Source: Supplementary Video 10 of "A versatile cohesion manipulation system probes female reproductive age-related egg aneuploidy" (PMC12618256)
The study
The authors engineered mice in which the meiotic cohesin REC8 carries a FKBP12(F36V)-mClover3 tag, so that it can be degraded on demand in live oocytes and eggs, and use them to study how chromosomes behave when cohesion or other structures are perturbed.

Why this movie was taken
It is the actin-drug-only condition of a set that also includes a DMSO control, the REC8 degrader dTAG-13, and both drugs together. A live, metaphase II-arrested egg from young REC8-FKBP12(F36V)-mClover3 mice is treated with Cytochalasin D, which disrupts F-actin; no REC8 degrader is listed for this egg. Grey is H2B-mScarlet, which marks the chromosomes/chromatids; actin, spindle and REC8 are not shown. Single panel, confocal time-lapse; the methods give z stacks of about 40 µm with 1.5 µm spacing, but do not say how this movie was projected. The printed clock runs from 0 to 217 min over 32 frames, about 7 min apart; 0 is the start of imaging. Scale bar 10 µm.

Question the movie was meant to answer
How does the arrangement of the chromosomes in an arrested egg behave over time when F-actin is disrupted without induced REC8 degradation?

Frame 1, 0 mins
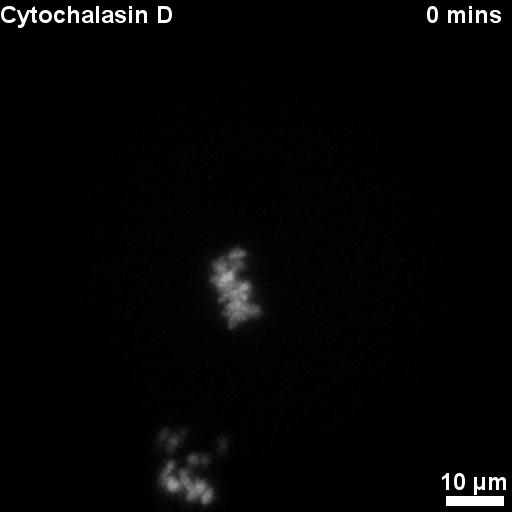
A mouse egg arrested in metaphase II holds 20 chromosomes, each a pair of sister chromatids joined near the centromeres by REC8 cohesin. Microtubules pull sister kinetochores toward opposite poles, and cohesion resists, so the balanced tension keeps the pairs at the spindle equator. Arrest holds because Emi2 restrains the APC/C, so separase stays inactive and REC8 is spared until fertilisation. F-actin works alongside this machinery: in other studies, cortical actin keeps the spindle near the egg surface, while spindle actin supports microtubule bundles and limits premature chromatid separation. Cytochalasin D removes that contribution while REC8 is left in place, testing whether cohesin and microtubules alone can keep the chromosomes ordered.

At the start, the egg's H2B-labelled chromosomes are congressed into one plate, roughly 14 µm long, seen approximately edge-on. Its outline is ragged and one arm or chromosome juts out at one end, but no chromosome lies clearly apart, so cohesion is probably largely intact; individual sister pairs cannot be resolved. The looser clumps about 30 µm away are probably the first polar body's chromatin, an aside to the question. The plate lies well inside the egg's faint outline, but depth is unknown, so spindle detachment from the cortex cannot be judged.

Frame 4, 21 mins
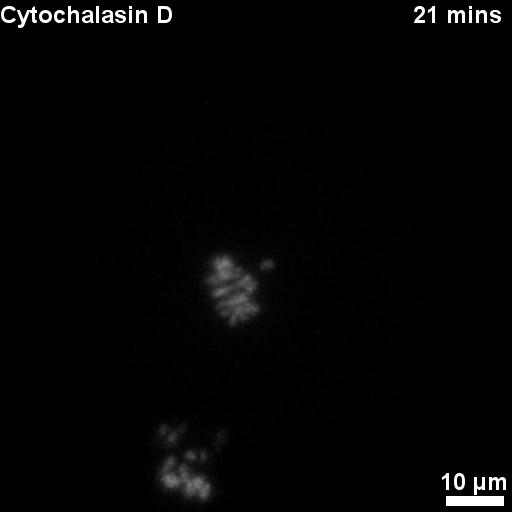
The egg's metaphase plate is loosening along the presumed spindle axis, with one small piece of chromatin now off the equator. This piece is first visible beside the plate at 14 min. By 21 min it lies about 2 µm farther out, a drift near 0.3 µm/min, about the speed measured for chromosomes moving poleward in mouse anaphase II (0.24–0.28 µm/min, PMC2664963), so ordinary spindle forces could drive it. No matching piece has left the other side, so this is not coordinated sister separation. It could be a lone chromatid pulled poleward after its cohesion failed, or an intact chromosome that lost balanced attachment. It holds only about 3% of the H2B signal, nearer one chromatid's average share (2.5%) than a chromosome's (5%), but chromosome size and sampled depth make that weak evidence.

The remaining chromosomes form distinct bars across the plate, which has broadened from roughly 6 to 7 µm and shortened slightly. Kinetochore pulling is probably stretching sister pairs that REC8 still largely joins. Bars like these also appear in the DMSO control egg of this set, so they do not by themselves show a loss of actin's restraint. Spindle tilting, which could also expose the bars, remains possible.

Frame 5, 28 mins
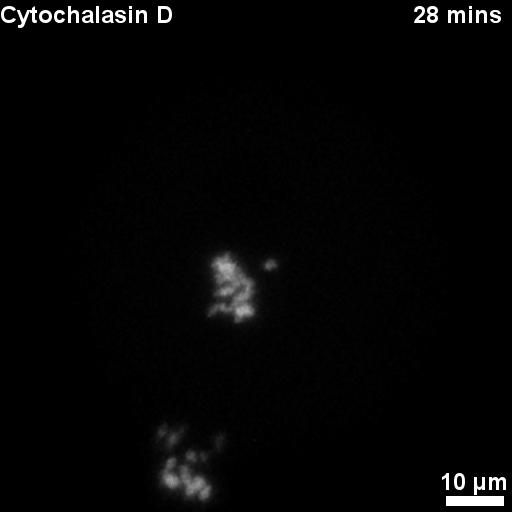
The egg's plate is losing its order without dividing into two sets. The parallel bars seen at 21 min have given way to a compact, irregular mass, with chromatin gathered along the side facing the stray piece and gaps on the other side. Sisters being steadily pulled apart should have lengthened or split the bars, so my earlier reading of stretched pairs is weakened. Uneven kinetochore pulling in a spindle lacking actin is probably shifting whole chromosomes, with REC8 still holding most pairs, but tilting or a change in sampled depth could also hide the bars.

The stray piece has moved only about 0.5 µm farther out, so its poleward drift has slowed sharply; it may be near a pole or weakly attached. At the plate's opposite end, one chromosome or arm now reaches toward the other pole but remains connected, so it is not clearly the stray piece's sister.

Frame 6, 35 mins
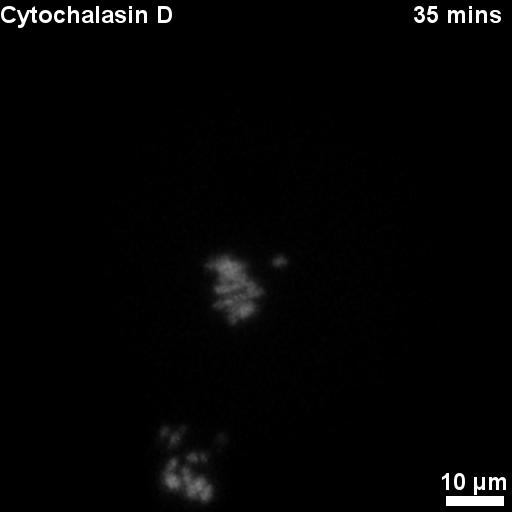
The egg's metaphase plate has regained its parallel bars across the presumed spindle axis, so the disorder at 28 min was at least partly transient or a change in viewing angle or sampled depth. The polar body's H2B dims together with the plate's at 21 and 35 min, so a shift in sampled depth or exposure is a real possibility. The central bars span about 8 µm, much as at 21 min and against 6 to 7 µm at 28 min, and still run largely continuously across the equator. That fits sister pairs under tension, with REC8 probably still joining most of them, although overlapping chromosomes could look the same. The arm that reached toward the far pole at one end has drawn in, while another now protrudes on that side at the opposite end; such shifting extensions suggest unsteady kinetochore pulling rather than a coordinated anaphase.

The stray chromatin has moved outward again by about 1.5 µm, roughly 0.2 µm/min, and only a little of this is shared with the plate. My suggestion that it had nearly reached a pole is therefore weakened; intermittent microtubule pulling is more likely. No second piece has clearly detached.

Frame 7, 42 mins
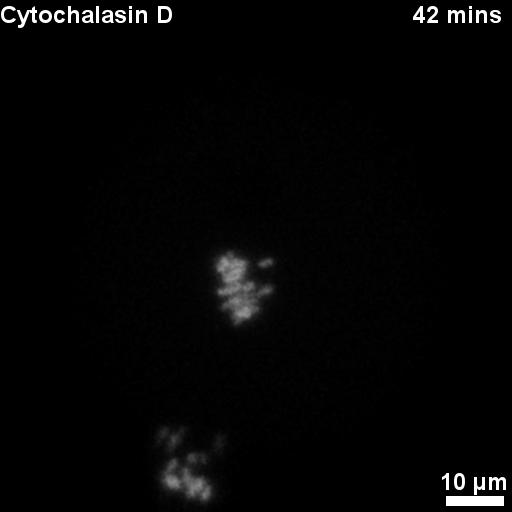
The egg's stray chromatin has reversed toward the equator while a second chromosome or chromatid is being drawn out on the same side of the plate. The stray piece moved back about 2.4 µm, roughly 0.3 µm/min, and with the adjacent plate end shifting about 1 µm toward it, the gap closed from about 5 to 2 µm. So its poleward drift was not committed. Microtubule attachment is probably switching between pulling and release, with chromokinesin pushing possibly contributing. An intact chromosome trying to recongress or an oscillating single chromatid would fit.

The second piece reaches about 2 µm farther out than the bulge seen there before, still joined by a thin neck. These opposite movements argue against spindle tilt as the whole explanation, although the plate has turned slightly. The protrusion toward the other pole has drawn in, and no matching sister has emerged there. Most chromosomes remain near the equator, so this looks like loss of alignment one chromosome at a time rather than anaphase, with REC8 probably still holding most pairs.

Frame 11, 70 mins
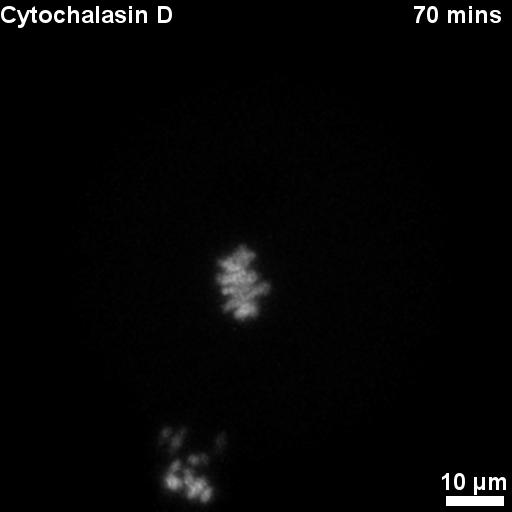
The egg has largely restored its metaphase plate without F-actin, after first spreading: the stray chromatin seems to have recongressed. By 49 min it can no longer be told apart from a bulge on the same side of the plate. The plate then spans about 8 µm along the presumed spindle axis at 49–56 min, with bars reaching nearly 10 µm, before it narrows to about 7 µm by 63 min as the bulge draws in. The second piece reaches about 0.9 µm farther out at 49 min, stays on a thin neck through 56 min, and is broadly joined to the plate by 63 min. Its tip has since retreated just over 1 µm, leaving an arm that still protrudes.

The loss of alignment I described at 42 min was therefore temporary. Return to the equator favours an intact sister pair regaining attachment to both poles, helped by microtubule dynamics and probably chromokinesin pushing. A lone chromatid can also return, as other work in eggs with reduced REC8 shows (PMC9858517), and overlap in depth could mimic rejoining. With no sets moving apart, microtubules and REC8 probably suffice for now to keep most pairs aligned, though not steadily.

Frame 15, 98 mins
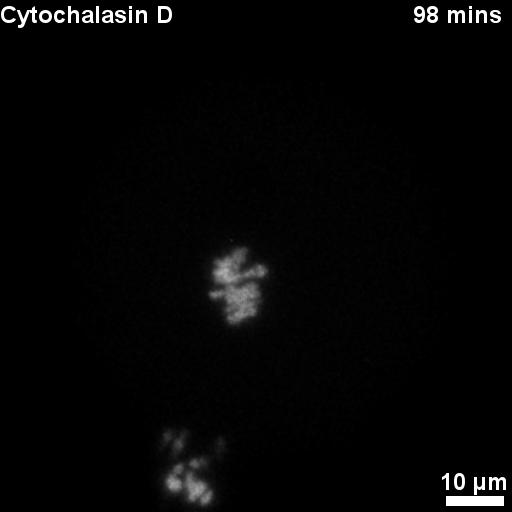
The egg has lost its alignment again without F-actin, so the recovery at 70 min was only a pause, and for the first time chromatin is clearly drawn toward both poles at once. The earlier arm pulls in by 77 min. A knob then moves out on that same side, about 1.3 µm by 84 min, and holds there; its thin neck becomes clearer as neighbouring chromosomes shift away. On the opposite side, a small rod moves out about 1 µm, stands apart at 91 min, and is rejoined by a thin bridge at 98 min while its tip holds still.

These could be sisters whose cohesion is failing, but they lie about 4 µm apart along the plate, so two chromosomes pulled independently are likelier. A cleft has also opened across the plate at 98 min, setting off two blocks whose edges are out of line by up to 2 µm on one side. Unbalanced microtubule forces probably part them, though a change in sampled depth could expose such a gap. Most chromatin remains near the equator, so REC8 probably still holds most pairs, and this is not anaphase.

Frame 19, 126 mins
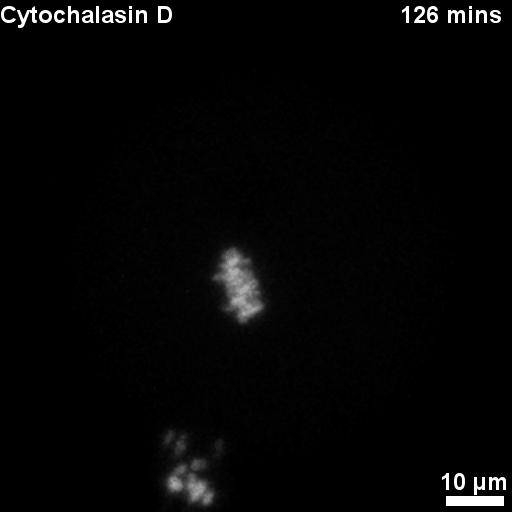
The egg has pulled its chromosomes back into one compact plate without F-actin, its second recovery, so chromatin at both poleward sides was again not committed to separating. The rod on one side is no longer distinct by 105 min, either drawn in or shifted along the plate. The opposite knob holds until 105 min, retreats just over 1 µm by 112 min, and merges by 126 min. Meanwhile another chromosome or arm near the plate's end moves out nearly 2 µm and mostly returns by 119 min.

These brief, staggered excursions fit individual attachments failing and being corrected, with REC8 probably holding most pairs; overlap could still hide a lone chromatid. The body is now roughly 6 µm wide, with only short arms protruding.

The cleft between the two blocks is still visible at 105 min and then closes, while the whole plate tilts by about 15° and the polar body chromatin stays put. The spindle has therefore probably turned inside the egg, perhaps more easily with weakened cortical anchoring, and that turn may account for part of the change in outline.

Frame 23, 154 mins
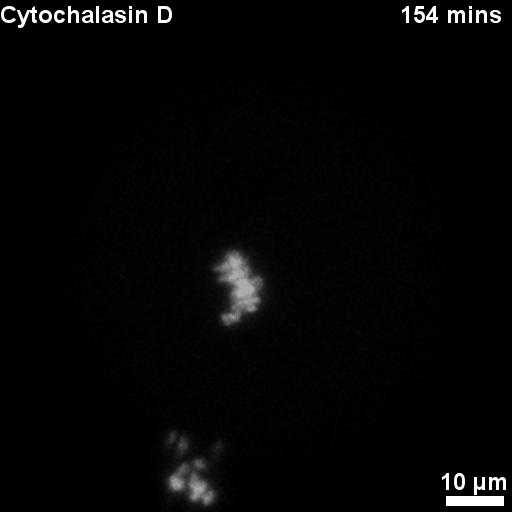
The egg's second recovery holds through 133 min, then gives way: the plate's middle shifts toward one pole from 140 min, and by 147 min both ends trail toward the other, so the equator is bent into a crescent about 1.2 µm deep. A rigid spindle turning could not by itself bend the plate this way, so turning is not the whole story; uneven microtubule forces across a spindle lacking actin are likelier. The DMSO control egg's plate also flexes, but by no more than about 0.8 µm and only briefly, so this bend is somewhat larger than the control's. A flexing spindle, or a tilted plate partly outside the sampled depth, remains possible.

At one end, an arm or chromosome is drawn poleward fastest between 140 and 147 min, nearly 2 µm, then eases back by under 1 µm. By 154 min it forms a knob joined by a narrow neck. No matching sister emerges opposite, and the middle remains about 5–6 µm wide, so whole chromosomes are probably shifting with REC8 still holding most pairs. This is misalignment without anaphase.

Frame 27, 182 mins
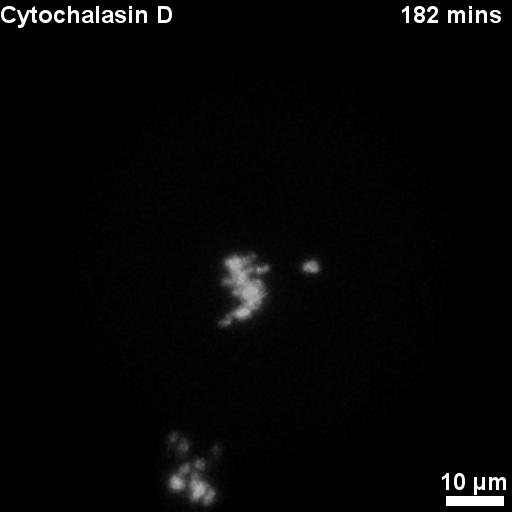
Without F-actin, the egg's unsteady alignment has now given way to its first wide chromosome loss. At 168 min one end of the plate sends an arm poleward. At 175 min a lobed knob appears about 4 µm beyond the arm's former tip, next to a thin arm, and by 182 min it lies another 6 µm out, with about 6 µm of clear space behind it. Microtubules are probably pulling it: it reaches nearly 0.9 µm/min, far faster than the earlier strays and about three times the poleward speed measured in mouse anaphase II (0.24–0.28 µm/min, PMC2664963). In other work, chromatids separated by REC8 loss also leave the equator faster when F-actin is disrupted (PMC9858517). It could be nearing a pole.

No matching piece leaves for the other pole; the protrusion opposite the departure draws in by 175 min. A whole chromosome held from one side, or one chromatid whose sister stays in the plate, would both fit. Its H2B signal is about twice the early stray's, which leans weakly toward a whole chromosome. REC8 probably still holds most pairs, as the main mass remains a bent plate. At its other end, the earlier knob has thinned into a tail toward the opposite pole, too far away to be an obvious sister.

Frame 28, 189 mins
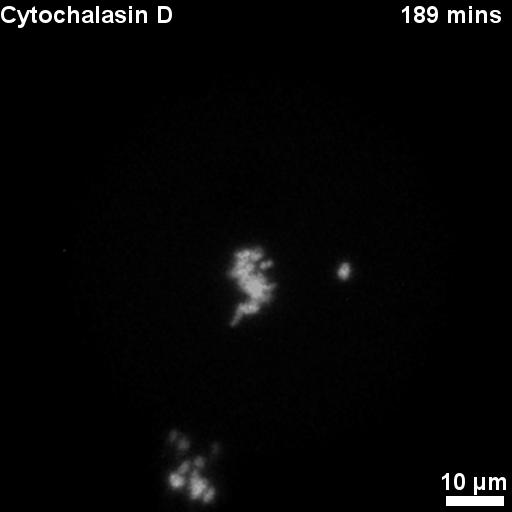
The egg, lacking F-actin, has driven the lost chromosome or chromatid farther still instead of retrieving it, the opposite outcome from the early strays. It travels almost another 6 µm in 7 min, still about 0.8 µm/min. The main plate shifts roughly 1 µm the same way while the polar body chromatin stays put, so whole-spindle drift explains only a small part.

The stray now lies about 16 µm from the plate's centre. In the companion dTAG-13 egg, where REC8 is degraded but actin is intact, separated pieces come to rest 14–18 µm from the plate, probably near the poles, so this one may be only now arriving at a pole rather than beyond it. Movement past the pole along microtubules or in cytoplasmic flow, or an elongated spindle, remains possible. Its long axis also turns from along its path to across it, which may reflect a change in attachment or simple tumbling.

No partner leaves for the opposite pole; the tail there straightens and swings partly back toward the plate. The small arm on the departure side is now almost separate. Most chromosomes remain together in a bent plate, so REC8 probably still holds most pairs.

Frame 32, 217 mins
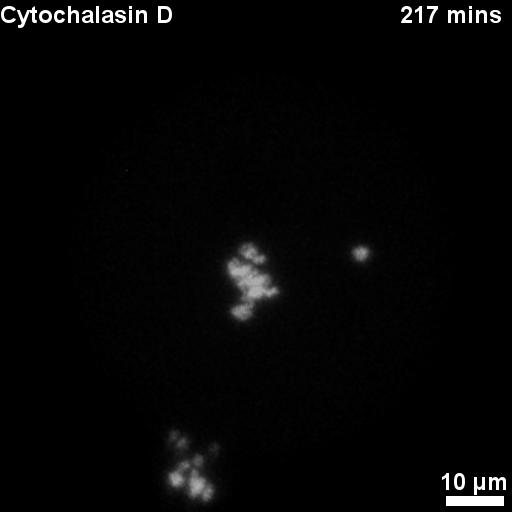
The egg ends the movie still arrested without F-actin, with one chromosome or chromatid lost and the remaining chromosomes near the equator but poorly ordered. The lost piece slows from about 0.25 to below 0.1 µm/min, and from 203 min it keeps a steady distance of 19–20 µm from the plate's centre. Arriving at a pole and stalling there would give this, with the pole rather far out; so would escape from the spindle and coming to rest in the cytoplasm. H2B alone cannot decide. Cytoplasmic flow now seems less likely than I allowed at 189 min, because in other studies streaming in arrested mouse eggs is driven from the cortical actin cap (PMC4966953).

A second piece stands clear on the same side at 196 and 203 min but is back beside the plate's end by 210 min, so microtubules probably still correct some attachments. The opposite tail draws in by 210 min, but its end block is left joined by a narrow neck, and a gap sets off the other end.

With no two sets separating, REC8 probably still holds most pairs, but neither single chromatids nor actin's role can be proved from this egg alone.

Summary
A metaphase II egg holds its sister pairs at the spindle equator by balancing microtubule pulling against REC8 cohesion, while Emi2 keeps separase inactive. Here Cytochalasin D removes F-actin's contribution.

The egg began with one ragged plate (0 min). A small piece of chromatin left the equator at 14–35 min, reversed by 42 min and apparently rejoined the plate by 49 min; the plate spread to about 8 µm at 49–56 min and order was largely restored by 63–70 min. Chromatin then extended toward both poles and a cleft opened across the plate (91–98 min), before a second recovery at 126–133 min. From 140 min the plate bent, forming a crescent by 147–154 min. Between 168 and 189 min one chromosome or chromatid moved away at nearly 0.9 µm/min, about three times mouse anaphase II speed (PMC2664963), then settled 19–20 µm from the plate's centre. Another piece separated at 196–203 min and returned by 210 min.

The remaining chromosomes stayed near the equator but disordered. Microtubules probably drove these excursions and corrections, with REC8 probably still holding most pairs. No anaphase occurred.

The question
With F-actin disrupted and REC8 not deliberately degraded, this egg kept most chromosomes near the equator for 217 min, but alignment was unsteady. Chromosomes strayed and returned, the plate repeatedly lost and regained order, and one piece was not retrieved. There was no wholesale separation into two sets.

The movie answers clearly how the arrangement behaves in this egg: 35, 98, 154 and 217 min show the misalignment, 70 and 126 min the recoveries, and 175–189 min the loss. The companion DMSO egg also widens, flexes slightly and extends arms, but sheds no chromatin clear of its plate in 300 min, so the detached pieces and the deeper crescent are what set this egg apart. The mechanism is answered only partly. H2B cannot distinguish chromatids from intact chromosomes, and one egg per condition cannot prove that actin loss is the cause. In other work, 12 of 25 young eggs given Cytochalasin D had at least two separated chromatids, against 2 of 20 controls (PMC9858517).

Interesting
1. The egg retrieved early strays moving at about 0.2–0.3 µm/min but lost the late, faster one. In eggs with reduced REC8, about 31% of scattered chromatids realign after actin disruption, against 62% in controls (PMC9858517), so mixed outcomes are expected. Retrieval may require a sister attached to the other pole; the lost piece could be a single chromatid or a chromosome held from one side, and its H2B signal, about twice the early stray's, leans weakly toward the latter. Confidence is moderate for the contrast, low for the cause. Kinetochore, microtubule and REC8 imaging across many eggs would test it.

2. Detached pieces left mainly on one side of the plate, early and late, apart from the rod at 91 min. One pole may pull more strongly or be less well focused, or the two attachments may differ. Confidence is low, from one egg and few events. Imaging pole markers and microtubule density while scoring exit direction would test it.

3. The plate lies near the centre of the egg's faint outline already at 0 min. The spindle may have lost its cortical anchoring, as expected when cortical actin is disturbed, or it may lie under the top or bottom surface. The gap of about 30 µm to the polar body chromatin is no evidence for this, because the DMSO egg shows a similar gap. Confidence is low without depth. Membrane and tubulin imaging in 3D, from before drug addition, would separate these.

